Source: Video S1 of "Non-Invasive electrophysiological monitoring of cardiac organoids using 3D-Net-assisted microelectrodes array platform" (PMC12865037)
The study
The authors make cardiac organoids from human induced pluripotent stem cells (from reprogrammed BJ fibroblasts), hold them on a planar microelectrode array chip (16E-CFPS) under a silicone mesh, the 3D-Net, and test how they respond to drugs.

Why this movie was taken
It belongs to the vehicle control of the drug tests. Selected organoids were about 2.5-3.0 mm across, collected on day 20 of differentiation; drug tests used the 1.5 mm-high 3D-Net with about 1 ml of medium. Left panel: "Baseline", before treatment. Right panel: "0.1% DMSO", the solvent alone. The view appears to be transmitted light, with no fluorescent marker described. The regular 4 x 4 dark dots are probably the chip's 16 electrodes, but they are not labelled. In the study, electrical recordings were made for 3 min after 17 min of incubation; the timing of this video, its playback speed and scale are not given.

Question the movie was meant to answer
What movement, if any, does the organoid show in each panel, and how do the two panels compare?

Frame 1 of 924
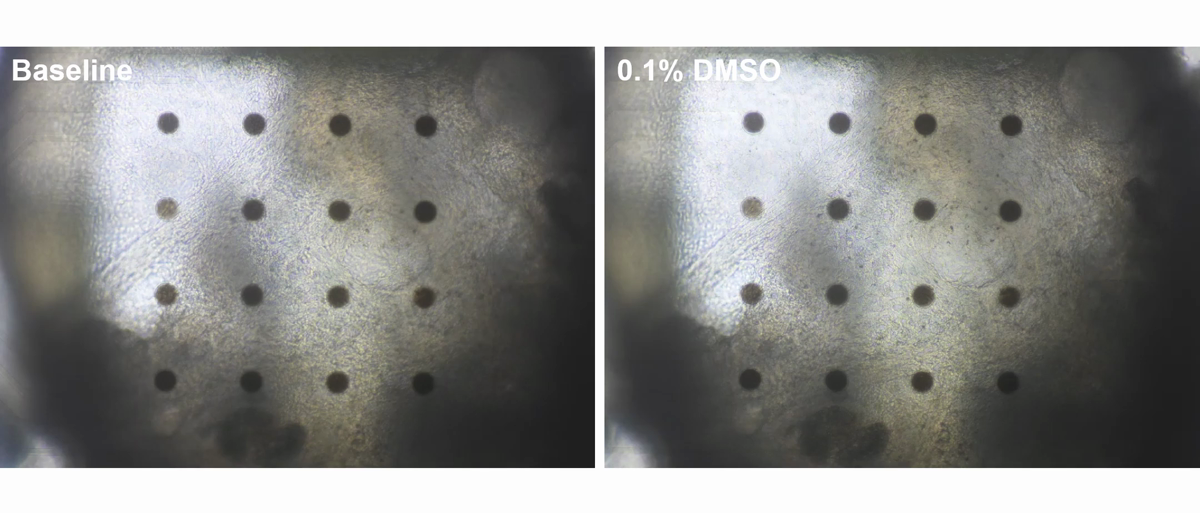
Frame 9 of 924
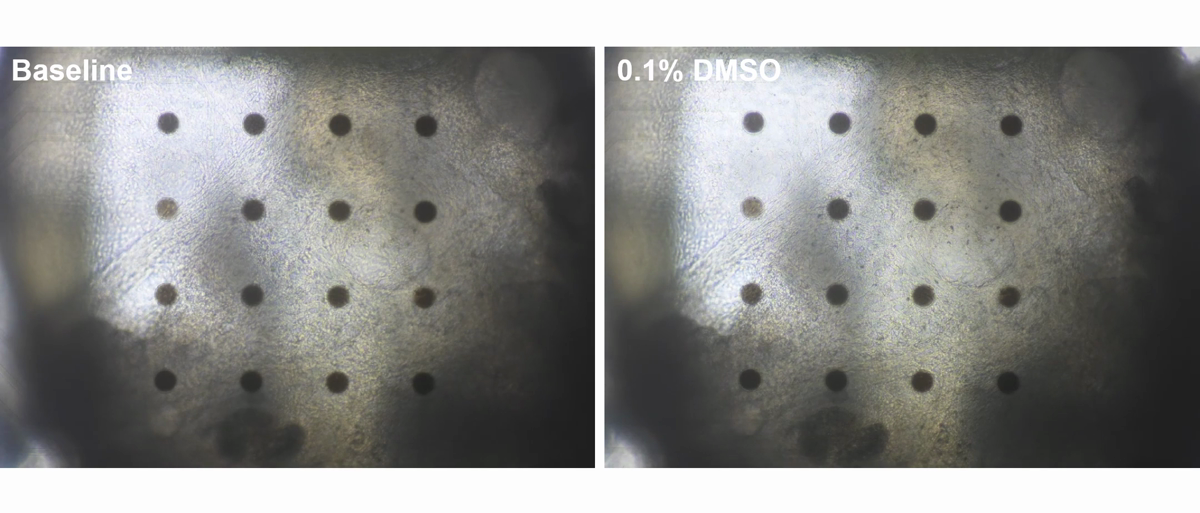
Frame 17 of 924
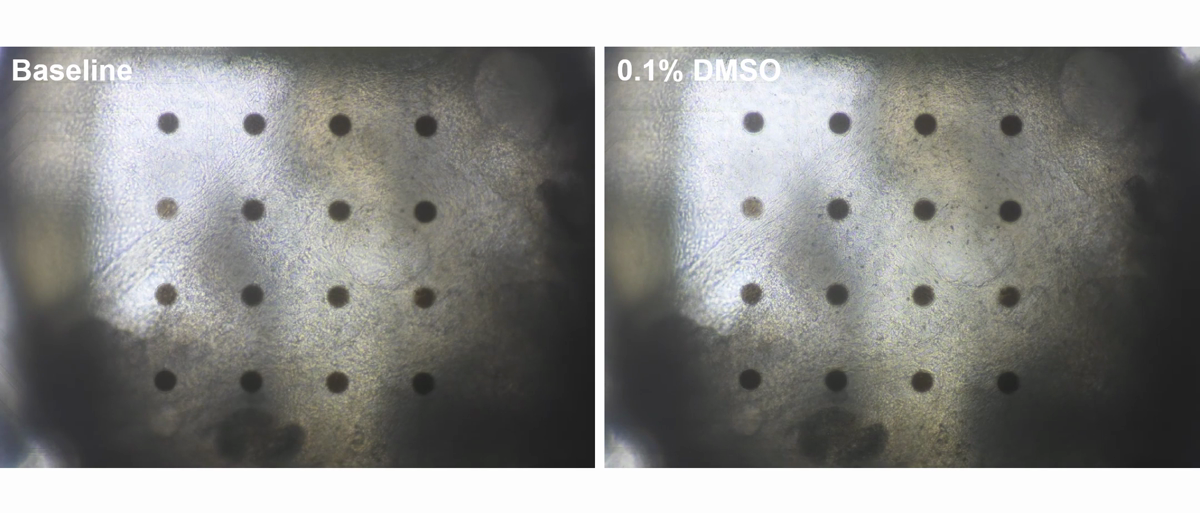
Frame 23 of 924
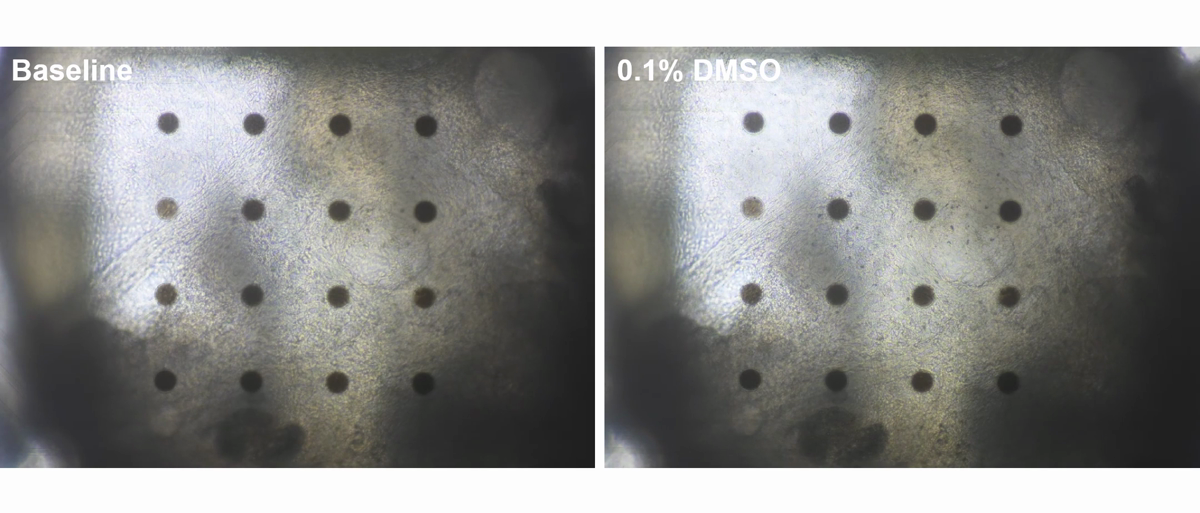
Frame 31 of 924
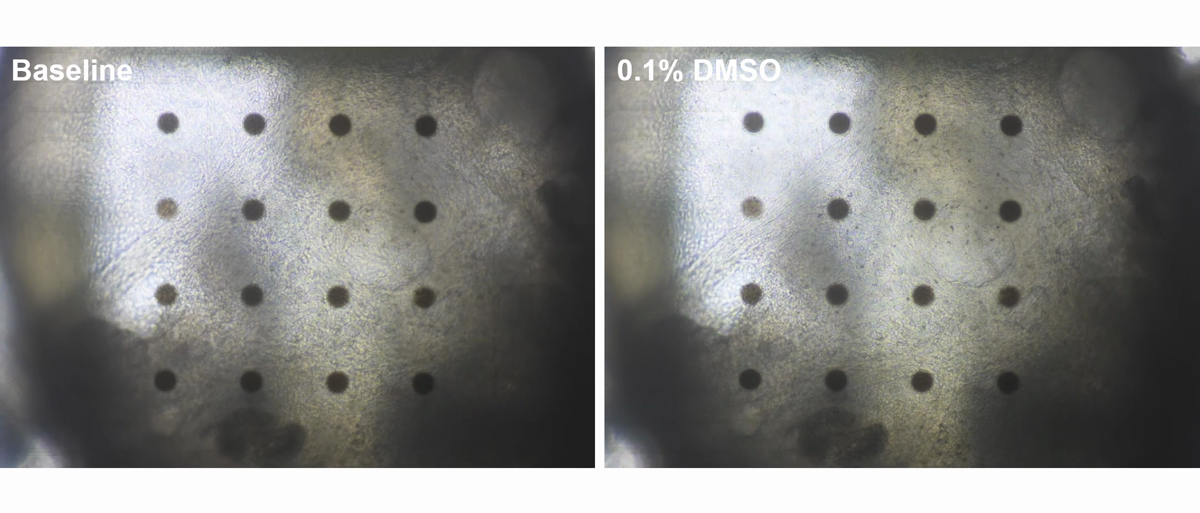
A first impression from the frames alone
Ordered, uneven motion: the streaked tissue moves least and peaks late, and central tissue moves one way and then briefly back. The earlier motion reading gave about 15% (baseline) and 13% (DMSO) of the electrode spacing at the margin, but only about 2% in the streaked tissue, which peaks about 2 frames later. Central tissue reverses direction within the beat. The order recurs beat after beat in both panels, so it belongs to the organoid and not to one noisy beat. Possible causes are activation spreading between regions, strong lobes stretching a weaker or non-muscle region before it shortens or recoils, or rebound against the mesh. Two frames is close to the timing limit of a clip with repeated frames.

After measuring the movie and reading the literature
Heart organoid's middle slides forth and back
In each beat of one lab-grown heart organoid, regions reach their peak movement at different moments, so tissue in the middle slides less than a pixel one way and then partly back, before and after adding the solvent.

The first reader proposed that this organoid does not contract as one piece: a streaked patch moves least and late, and central tissue moves one way and briefly back. The cause cannot be tested here, because there is no calcium, voltage, stain or side view. The motion can be measured, and only part of the claim survives.

What fails: the centre, not the streaked patch, moves least, and the patch's total displacement does not reliably peak after the margin.

What holds: movement is very uneven, from 14 px or more at the lower-left corner to under 1 px at the centre. The centre shifts about a quarter of a pixel up, then a fifth down, in 17/17 baseline and 16/16 DMSO beats. Reversing pixels lie in the same places in both panels (map correlation 0.87). The right flank and bottom do not reverse. Repeated frames were removed, shadow filtering gave the same result, and a known sub-pixel shift was recovered. Apparent electrode motion, up to 0.5 px beside moving tissue, makes the exact size uncertain.

The streaked patch shortens by about 2% in every beat, around 1.7 frames after the margin, roughly one true exposure; one of four intervals for this lag reaches zero. It is often stretched first: 8/9 and 15/17 baseline beats by two methods, but 8/10 and only 8/18 in DMSO. That is suggestive, not established.

Elsewhere, a second organoid reverses in 5/5 baseline beats and 9/14 under isoproterenol; a third, dark and noisy, in 1/4; an arrested organoid shows no beat-like motion. So clear reversal is seen in two organoids, not shown as a general property.

The simplest reading is coupled regions pulling slightly out of step, drawing intervening tissue one way and then back. Electrical spread, slower twitch, or a passive patch could each supply the delay. Rocking under the net is a serious rival, especially in the second organoid.

The source paper measures no motion. Its Fig. 4 reports unchanged electrical signals with DMSO; all five figures and the supplement legends were checked, but the supplement images could not be opened. The nearest known result is in cardiomyocyte sheets, where contraction starts out of electrical order and the centre may be passively stretched. Multi-peaked motion in sheets and engineered tissue and strain asynchrony are also known. What is left as new is this pattern in a net-held organoid: a new case of a known kind, of modest interest.

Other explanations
1. Rocking, sliding or rebound under the silicone net (about 25% as main cause; may dominate in the ISO movie, where the whole central field reverses by several px). For: the net presses from above, Figs 2-3. Against in the main movie: regions move differently and local strain changes, which rigid in-plane sliding cannot give. Tilt in depth not excluded; no test possible from one view.
2. Passive or weaker streaked patch loaded by neighbours (about 40% for the streak, compatible with the best explanation). For: small motion, stretch first in most baseline beats. Against: no stain here; stretch not robust in DMSO.
3. Electrical spread as the source of delay (about 30%, compatible with the best explanation). A published mean of about 5 cm/s in a cardiac organoid would give about 50 ms over 2.5 mm, near the 60 ms lag if playback is real time at 30 fps, which is assumed. Untested.
4. Artefact: repeated frames, rolling shutter, shadows, shake (about 8%). Against: repeats removed; filtered flow agrees; rolling shutter cannot separate two components of one region; clearest electrode moves 0.04 px. For: electrodes close to moving tissue show up to 0.4-0.5 px apparent motion from window leakage, as large as the central signal, so its exact size is uncertain.

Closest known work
Nearest: PMC7511828 (opened at search terms): iPSC cardiomyocyte sheets, contraction starts at several sites out of electrical order and the centre may be passively stretched. Same: uneven mechanical order, passive centre. Differs: flat sheet, not a net-held organoid; no within-beat reversal in the passages read. Left as new: only this pattern in a net-held organoid, repeating at the same pixels.
PMC10964252 (opened): several motion peaks per beat in sheets and engineered tissue; its organoid had single peaks, which differs from here.
PMC13492994 (opened): strain-peak asynchrony as a metric in microbundles; different tissue.
PMC10716988 (opened): early shortening then rebound stretch in dyssynchronous ventricles; same principle, whole hearts.
PMC11838751 (opened): electrical activation maps of cardiac organoids; electrical, not mechanical.

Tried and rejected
Streak as least mobile: rejected. Streak displacement peak 2 frames after margin: not supported. Streak stretch in every beat: rejected, 8/18 in unfiltered DMSO. ISO effect on reversal: not claimed; the fold had 2 usable baseline beats and an unstable rest level at the fast rate. My earlier 'all six' ISO baseline beats is corrected to 5/5 complete beats. E-4031 baseline: 1/4, no support. Margin loop: too scattered. Shadows and repeated frames as sole cause: rejected. Cannot be run: calcium or voltage maps, per-electrode timing, stain, side view, original frame rate.

